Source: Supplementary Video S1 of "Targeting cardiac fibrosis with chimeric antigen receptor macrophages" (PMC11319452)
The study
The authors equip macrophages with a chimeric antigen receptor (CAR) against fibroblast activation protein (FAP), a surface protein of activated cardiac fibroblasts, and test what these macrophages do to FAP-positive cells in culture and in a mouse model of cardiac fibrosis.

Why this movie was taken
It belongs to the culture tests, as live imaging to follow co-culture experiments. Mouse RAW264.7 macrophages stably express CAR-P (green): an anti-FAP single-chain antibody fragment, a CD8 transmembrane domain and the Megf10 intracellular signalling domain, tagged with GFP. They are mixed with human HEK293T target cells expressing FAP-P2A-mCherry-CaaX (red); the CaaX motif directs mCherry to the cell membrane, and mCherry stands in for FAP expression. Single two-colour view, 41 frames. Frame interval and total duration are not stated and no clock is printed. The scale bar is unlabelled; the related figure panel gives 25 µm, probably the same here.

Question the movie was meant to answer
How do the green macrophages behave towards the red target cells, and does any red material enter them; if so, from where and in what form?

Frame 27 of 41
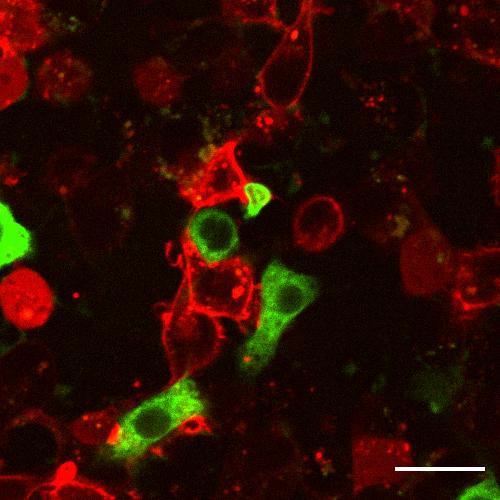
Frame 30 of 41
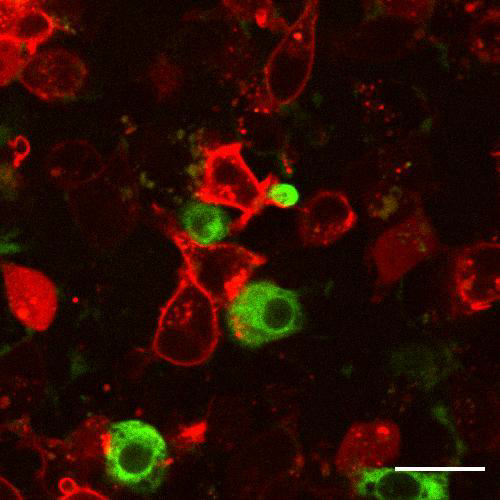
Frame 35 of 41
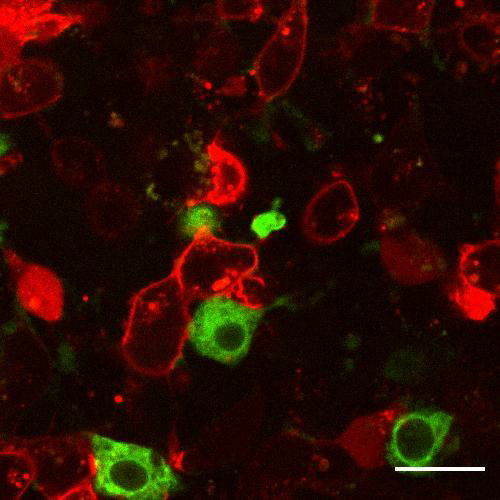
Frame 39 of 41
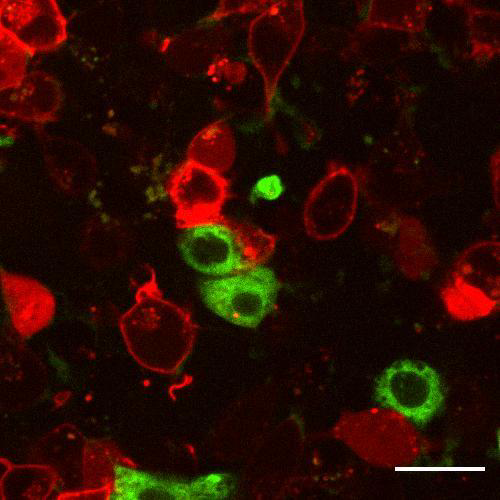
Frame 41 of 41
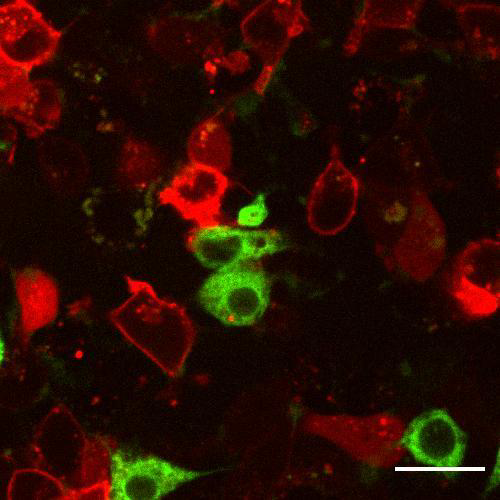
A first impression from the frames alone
A compact mCherry spot moves with one macrophage long after it appears at frayed target strands. Seen: a compact mCherry spot appears at the strand tips, then lies in the GFP-filled cytoplasm while the cell stretches, retracts and rounds. It is weak around frames 32-36 and sharp again at 37-41. Inference: a torn piece of target membrane was internalised (trogocytosis), and mCherry survives in the compartment. The gap, the unresolved break and the late overlap with a second target leave identity and donor open. No clear GFP rim surrounds the spot, so it is also open whether CAR enters with the cargo.

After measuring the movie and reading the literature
A red fragment stays with one macrophage
In one engineered macrophage, a red speck that is probably a nibbled piece of the neighbouring target cell is seen for about 18 minutes, fades at the cell's edge, and a similar bright speck is seen beside the nucleus at the end, an example of nibbling the authors already describe.

The claim that one swallowed piece persists needs three things shown: entry, source and unbroken identity. None can be fully tested here, with a single plane, one colour for all targets and three minutes between frames.

What is seen comes from 1 macrophage in 1 movie. At frame 24 a red strand from the neighbouring target reaches its lower edge. At frame 25 an isolated spot sits at the end of that strand, and over frames 26-29 it travels in the macrophage's stretching, then retracting process while the strands stay behind. In 7 of 7 frames (25-31) it far exceeds other isolated red peaks in the cell (82-109 against 19-26), and a similar spot does so in 5 of 5 frames at the end (37-41), beside the nucleus.

The middle is weak. In frames 32-36 the spot is dim, and at frame 34 another peak is stronger. In frames 32-34 it lies on the macrophage's rim, not deep inside. An automatic linker does not connect the two bright phases. One particle drifting through focus is possible; so are a piece stuck to the surface, or two separate pieces.

The start is also less certain than it looked. The same macrophage already carried a spot in frames 19-22, lost at frame 23, and the linker joins that spot to the one at frame 25. The later spot could be the earlier bite back in focus.

Matching Fig. 1d to the movie by eye gives a clock of 3 minutes per frame. The full span is 48 minutes, but the securely seen stretches are about 18 and 12. Video S2 shows a spot in another target-touching macrophage, also tracked only in pieces. There is no control movie; the paper's counts show fewer vesicles without antigen, signalling tail or specific binder.

The biology is ordinary. The paper calls it nibbling and arrows this macrophage, stopping at frame 21. Megf10 receptors were built to trigger such bites, seen earlier with the same red membrane label. RAW264.7 cells were filmed moving nibbled puncta inward in 2011, and protrusion, pinch-off and movement have been filmed since. What is left as new is the possible persistence of one bite for three quarters of an hour. As mCherry resists degradation (established knowledge), even a secure track would not show that cargo escaped digestion.

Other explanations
1. Two particles, before and after the dim stretch (about 30%). For: automatic linking breaks; frame 34 is not the strongest peak; threefold brightening at frame 37; targets still touch the cell. Against: a faint peak lies on a continuous path by eye in all 5 dim frames.
2. Same vesicle as in frames 19-22, back in focus at frame 25 (about 25%). For: same cell, similar brightness, joined by the linker, nucleus-relative shift 22 px in 3 frames. Against: the strand tip at frame 24 points at the new site. This would still be nibbled material, from an earlier bite.
3. Fragment stuck to the surface, or above or below the cell (about 25%). For: at the rim in frames 32-34, single plane, no steady GFP dip. Against: perinuclear and 5.8-8.5 px inside the edge in frames 37-41, which a particle on top of the cell could also give.
4. Uptake of free debris or extracellular vesicles (about 10%). For: free red particles are common. Against: first seen at the contact.
5. Bleed-through or compression (under 3%): compact, far above red speckle, no matching green peak in the bright frames.
Rivals 1-3 overlap with each other and with nibbling, so figures do not sum to 100%.

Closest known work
Nearest: PMC6008046 (opened; Morrissey et al. 2018). Megf10 CAR-P macrophages take fully internalised mCherry-CAAX bites over 1 um from Raji cells in 78% of cells within 90 min, with a movie and a tail-less control. Same receptor design, reporter and vesicle form; differs in antigen, cells and a 30-min movie. Left as new here: at most the time course of one spot after the bite, whose identity is not secure.
PMC3022012 (opened): RAW264.7 cells trogocytosing antibody-coated Ramos cells; submicron puncta move inside near the contact and become spread through the cell, image at 70 min. Same macrophage line and course; Fc receptor, not CAR.
PMC13253326 (opened): macrophages stretch a living target's protrusion, pinch off a vesicle (whole process under 10 min in one video), puncta then move in the cytoplasm; material poorly fuses with lysosomes. No CAR; cytosolic label.
PMC13050468 (opened): CAR macrophage trogocytosis with reversible antigen loss on targets.
PMC11838726, PMC12716991 (abstracts only): target tension sets trogocytosis versus phagocytosis.

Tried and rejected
- GFP dip or rim as proof of internalisation: inconsistent (0.79-1.49), rejected.
- Edge distance as proof of internalisation: supports it in frames 37-41, against it in frames 32-34.
- Automatic linking as proof of one identity: breaks at frames 30-36 and instead joins the earlier spot.
- My earlier statement that only one bright isolated spot is seen at a time was wrong: a check lists a stronger peak (46) in the same box at frame 32, probably the target edge, and a check one of 35 at frame 34.
- First automatic peak at frame 33 fell outside the cell through a mis-entered seed; corrected in a check.
- Vacuoles of the bright cell and the target's disappearance at frames 37-41 were not pursued.

